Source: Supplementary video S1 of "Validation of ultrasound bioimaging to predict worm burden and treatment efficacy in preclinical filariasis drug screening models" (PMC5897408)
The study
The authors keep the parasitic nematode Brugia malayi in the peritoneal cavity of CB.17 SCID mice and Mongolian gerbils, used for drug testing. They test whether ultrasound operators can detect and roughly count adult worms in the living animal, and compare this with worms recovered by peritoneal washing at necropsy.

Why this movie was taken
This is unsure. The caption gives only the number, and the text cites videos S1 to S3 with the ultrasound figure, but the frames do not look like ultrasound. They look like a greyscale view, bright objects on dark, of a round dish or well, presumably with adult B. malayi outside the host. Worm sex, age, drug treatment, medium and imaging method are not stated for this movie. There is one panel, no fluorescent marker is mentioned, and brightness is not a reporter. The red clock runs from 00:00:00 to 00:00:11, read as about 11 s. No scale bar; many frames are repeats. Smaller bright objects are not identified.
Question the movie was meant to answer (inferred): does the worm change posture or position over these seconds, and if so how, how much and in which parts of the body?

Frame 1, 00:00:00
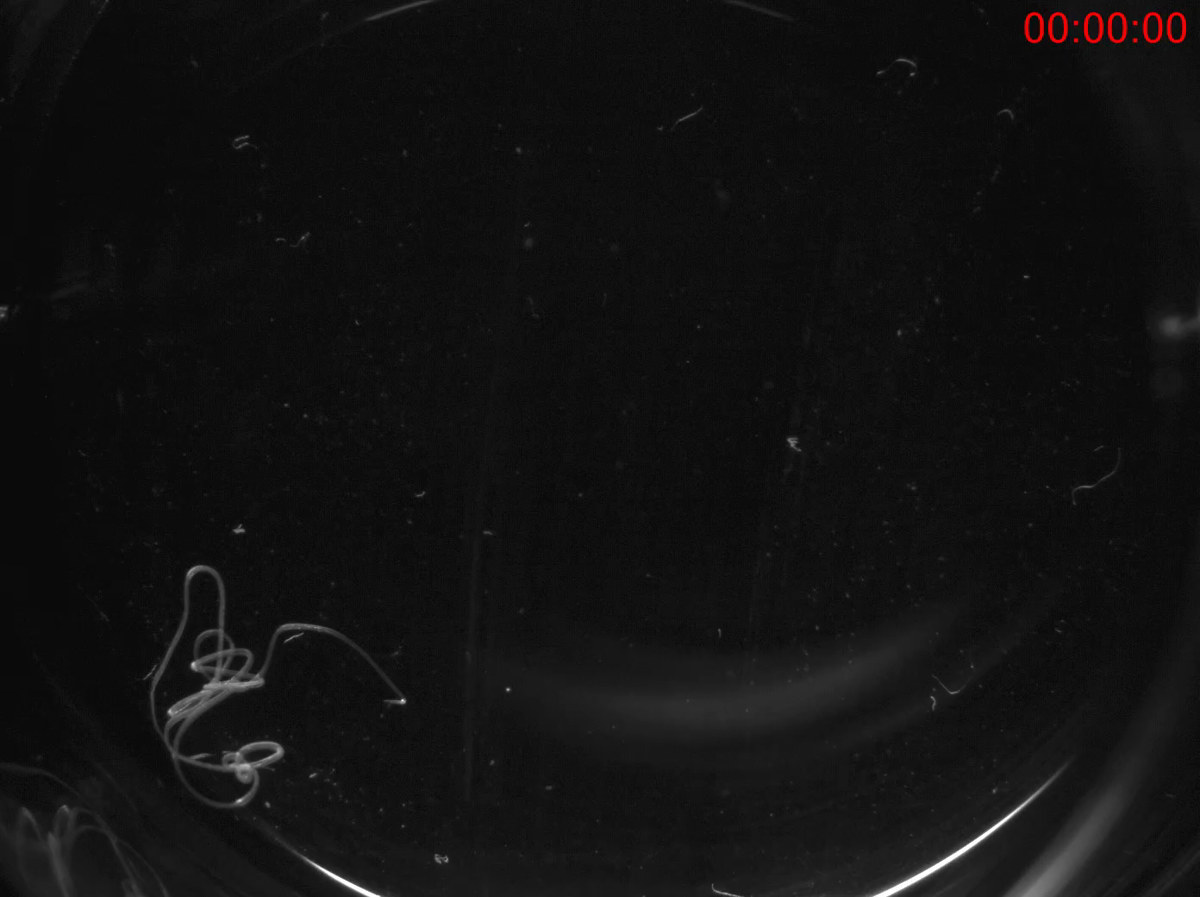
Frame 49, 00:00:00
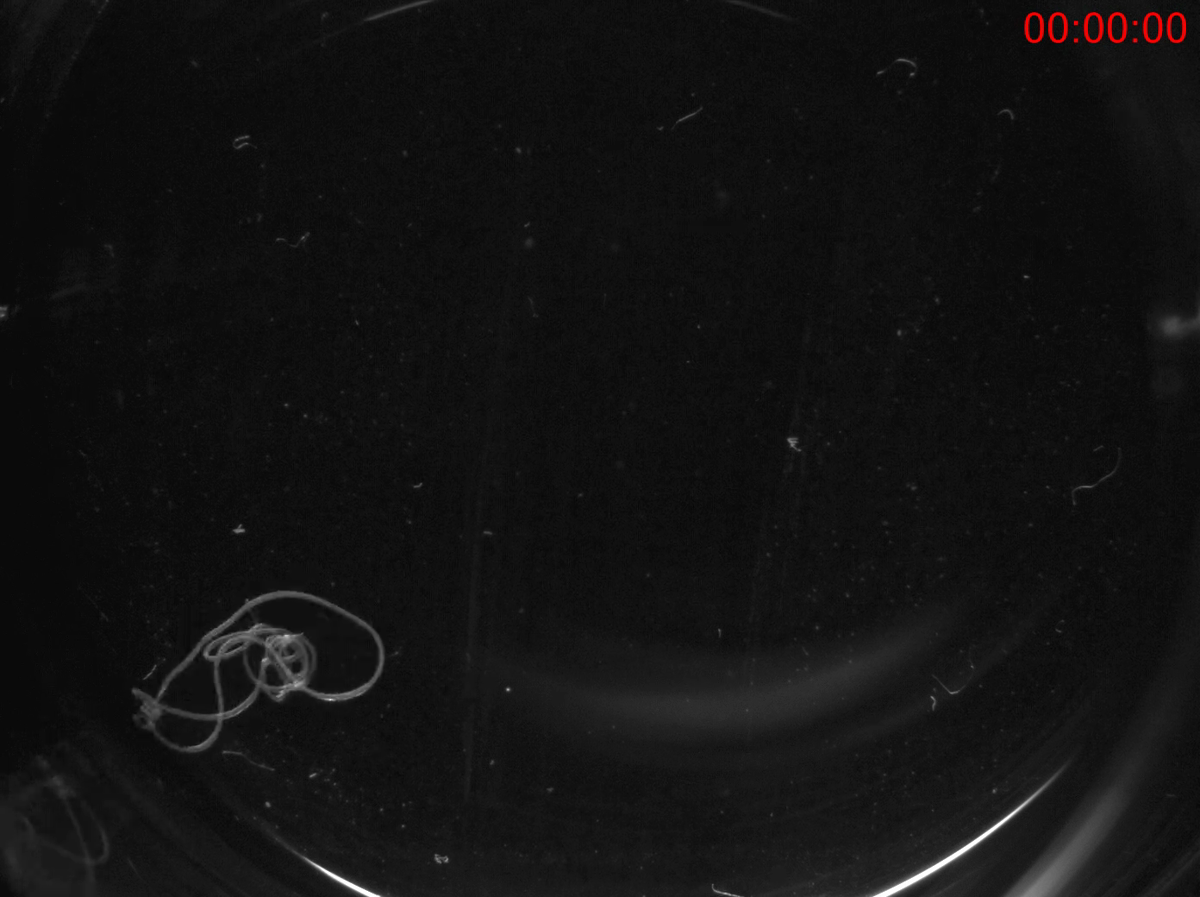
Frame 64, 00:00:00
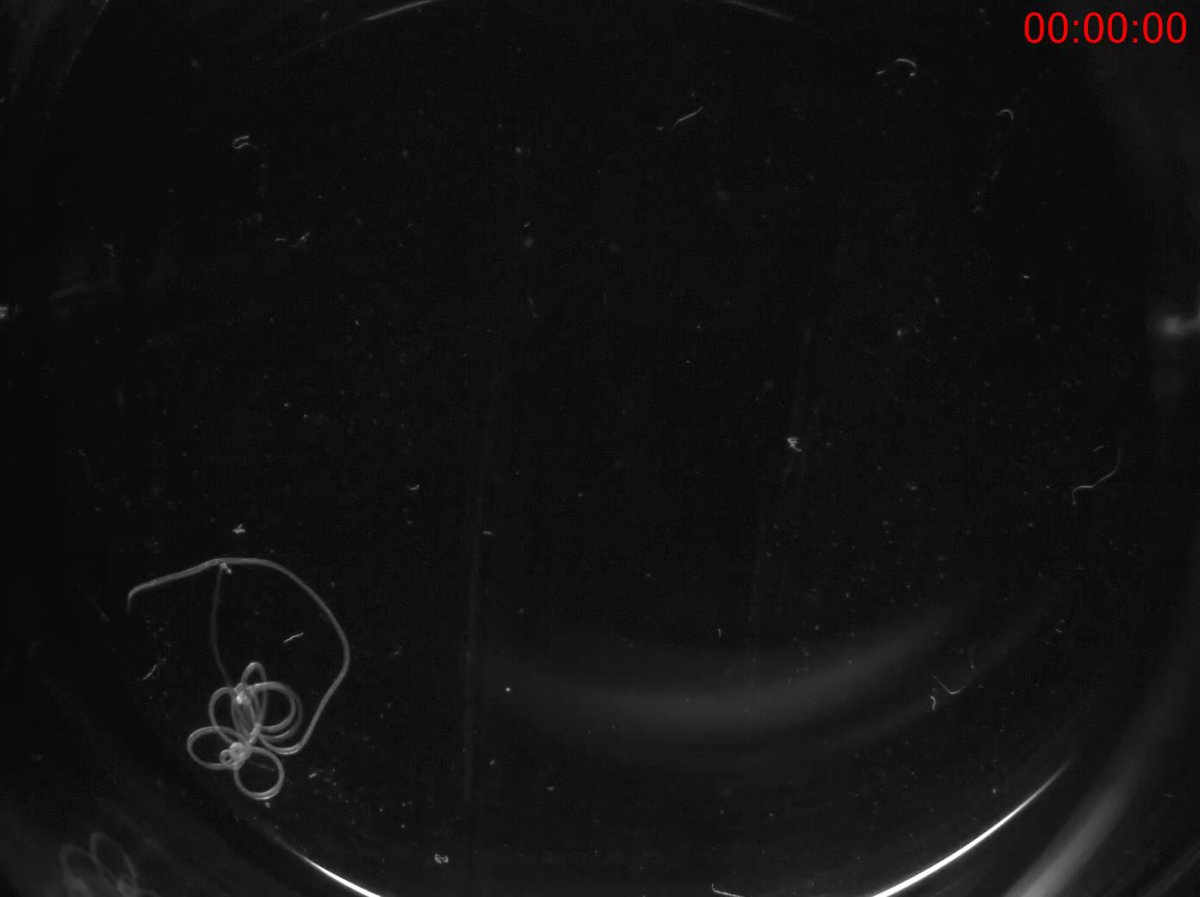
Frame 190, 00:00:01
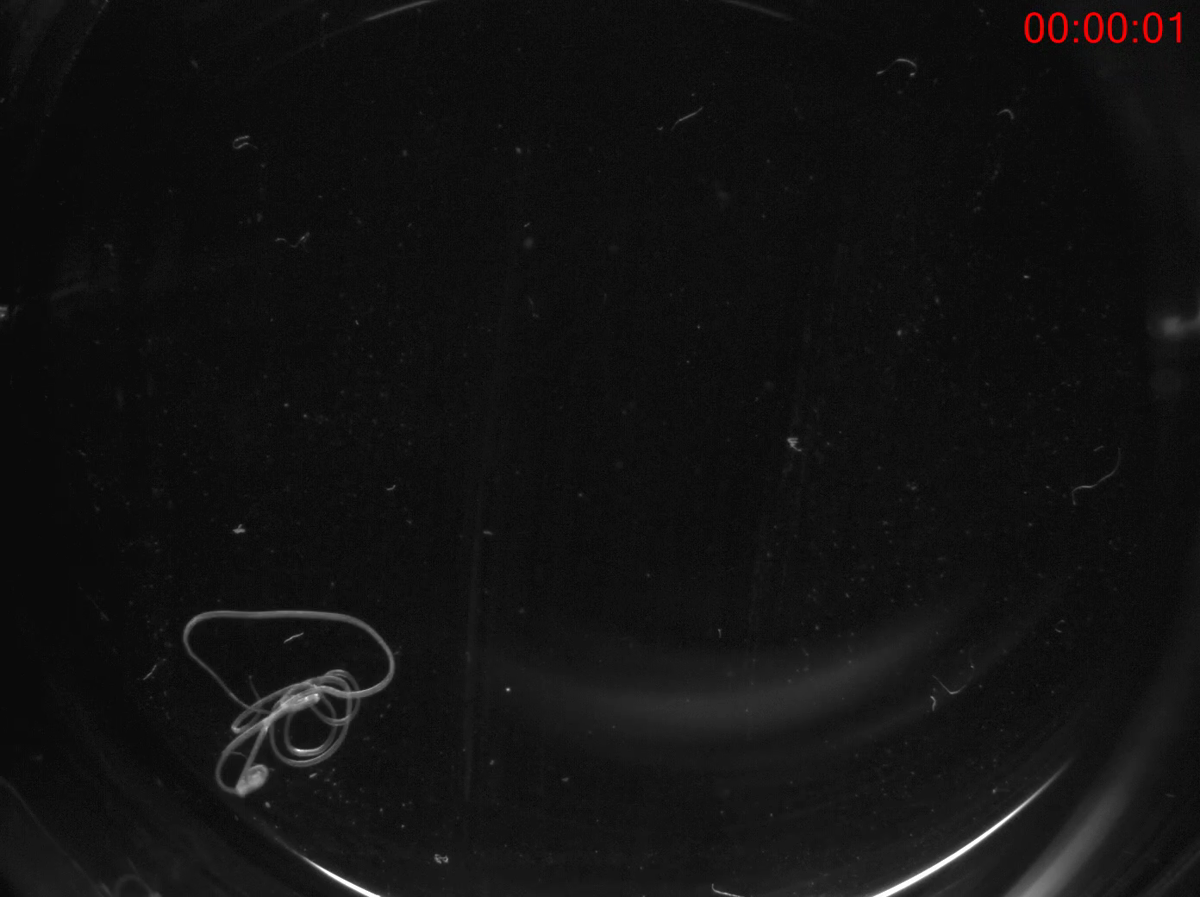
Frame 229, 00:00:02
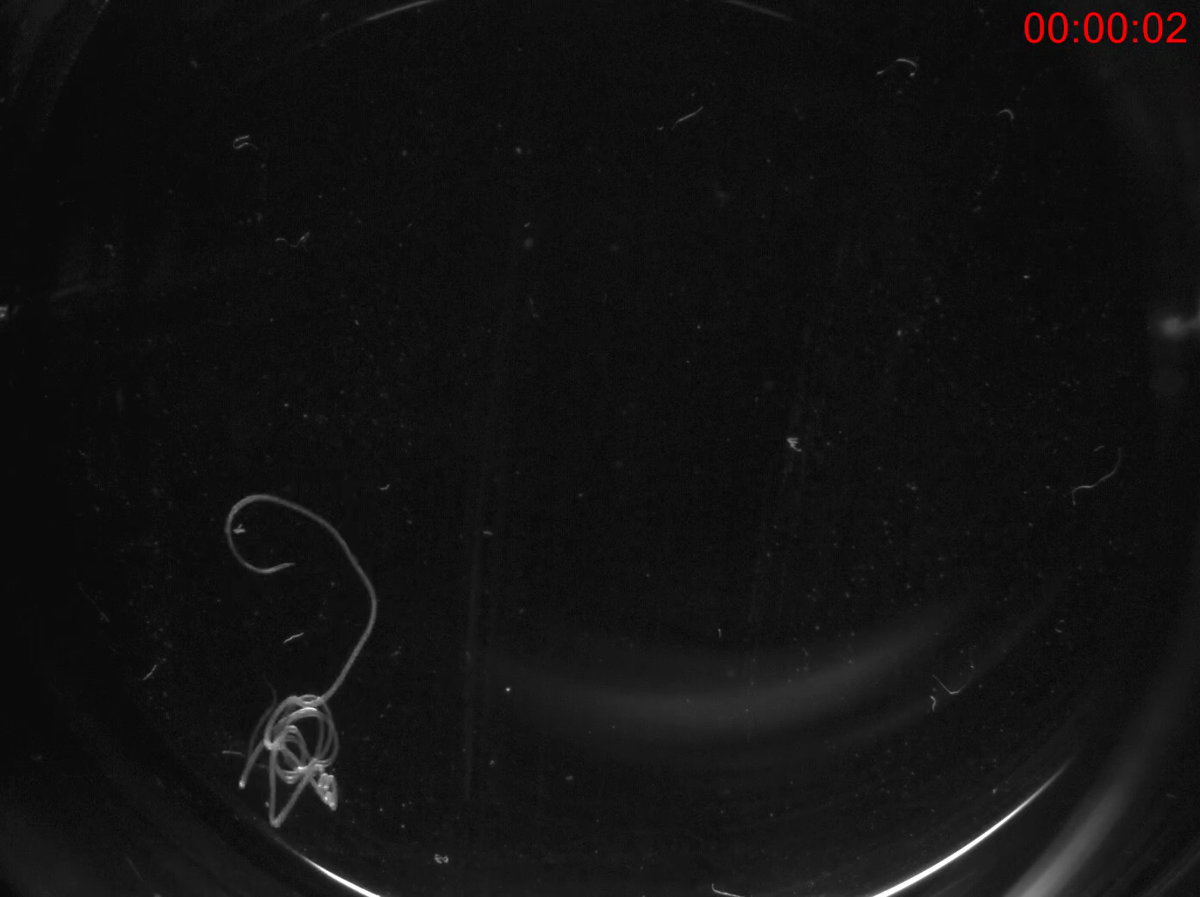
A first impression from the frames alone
One short mid-body stretch stays in a tight helix while the rest of the worm keeps remodelling. The loops on either side of this coil open, close and slide within fractions of a second, yet the coil is found again after almost every rearrangement (for example frames 1, 159, 361, 541, 601, 628, 658, 728, 886, 949, 1042). Its curvature is much tighter than in any neighbouring loop. Sustained local contraction is one explanation. A cuticle kink, an injury or fixed bend from recovery, or strands mechanically caught on each other are others. Early views show a bulkier double ring or stack, and many later views a single small ring. The coil may therefore have lost turns, or it may only have turned in space. The cause cannot be read from this movie.

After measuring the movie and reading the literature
One tight coil persists in a writhing worm
In one film of one parasitic thread-worm in a dish, a tiny spring-like coil about two body-widths across was recognised in 43 of 48 evenly sampled poses while the rest of the body kept changing shape, but the film cannot tell a held muscle contraction from a knot or a kink.

Two tests this claim needs could not be run: the body could not be traced from a tip to the coil, so a fixed body position is unproven, and nothing in the movie reports muscle, so the cause is untested. The automatic ring detector also failed.

What is seen is one worm. It writhes so actively that successive distinct pictures share only about a fifth of their outline (median overlap 0.19 over 193 poses). In every fourth pose I looked for the coil: it was recognised in 43 of 48, doubtful in 4 and not seen in 1 (three settled). The count was not blind. Its centre-line is about 12 pixels across, or two body-widths, while neighbouring loops are several times wider.

It is more than two strands crossing. Side views show two stacked rows of cross-sections (489, 499, 543/551). Light inside the ring corresponds to 55-93 pixels of body in hand-centred frames, about two turns in most, whereas ordinary strands gave 27 where 28 was expected, with wide scatter. It is not an end of the worm: a strand leaves on each side, and both tips are visible elsewhere in several frames.

Its look changes. Early it is a bulkier stack with extra small loops; from about frame 489 it is mostly one ring. It appears more open around 889-929, but the light measurement does not clearly show loosening, and an apparent decline in turns was partly a centring error. A possible second small ring at 1015 means it may not be unique. After about 1075 it is lost in the tangle.

Sustained local contraction is my leading guess at about 40%. A real knot or self-snag follows at 30%, since strand order inside the coil is unresolved. A fixed kink and coils re-forming at different points are each about 15%.

The other two movies are ultrasound and cannot test this. Both source figures and the passages read say nothing about body shape. Untreated adults are already described as convoluted 'with distinct knots' (PMC11161659) and 'characteristically coiled' (PMC6779273), and diethylcarbamazine curls the whole worm into a ball (PMC7387335). Coiling is therefore ordinary; what remains is one persistent, very tight local coil in one worm of unknown sex and treatment. Magnified imaging, several worms and a relaxing drug would separate the causes.

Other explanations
1. True knot or self-snagged strands, about 30%. For: persists without muscle effort; the early bulkier tangle could be a knot working down; at 915 there is a second small hole near the crossing. Against: regular stacked turns in side view; 889 and 929 look like a simple open loop, which a closed knot should not become. Over/under order was not resolved.

2. Kink, cuticle injury or fixed bend, about 15%. For: very tight, seen in most poses. Against: appearance changes; a fixed bend does not readily give two turns. Not testable here without magnification.

3. Coils forming at different body points at different times, about 15%. For: arc length not traced, successive poses nearly independent, other small loops exist (27, 353, possibly 1015). Against: recognised in 42 of 44 sampled poses up to 1015; no forming or dissolving event recognised.

4. Coiled male tail or a second worm, low. Two strands leave the coil and both tips are elsewhere; no more than two tips were noticed.

5. Duplicated-frame or compression artefact, rejected: 193 distinct poses.

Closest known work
Nearest: PMC11161659 (passages read). Single adult B. malayi; control and low-dose worms are 'active and convoluted with distinct knots', fewer with drug. Same: knots and loops are ordinary active posture. Left as new: one very tight, about two-turn local coil recognised across most poses of one worm; that paper's passages give whole-body measures only. Its figures and movies were not viewed, so they may show the same thing.

PMC6779273 (passages read): untreated adult female 'characteristically coiled' and continuously moving. Differs: whole worm.

PMC7387335 (passages read): diethylcarbamazine curls adult females into a ball by spastic paralysis. Differs: whole body, drug-induced.

PMC3269415 (passages read): WormAssay dark-field motility; no posture analysis found.

PMC9205518 (passages read): motility scored; no coil found.

PMC10523214 (search listing only): entanglement among many worms.

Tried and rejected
Automatic ring matching was not specific and was not used for prevalence; replaced by an evenly spaced, unblinded visual count. First-pass turn counts were confounded by neighbouring strands and drifting centres, and a check crashed part-way; key frames were re-done by hand with an ordinary-strand control. Tip-to-coil arc length could not be traced. Net unwinding over time: not supported after re-centring. Real speed: successive poses barely overlap and are not visibly smeared, so the clip may be time-lapse or sped up; the 11 s clock is not proven real time (inference).

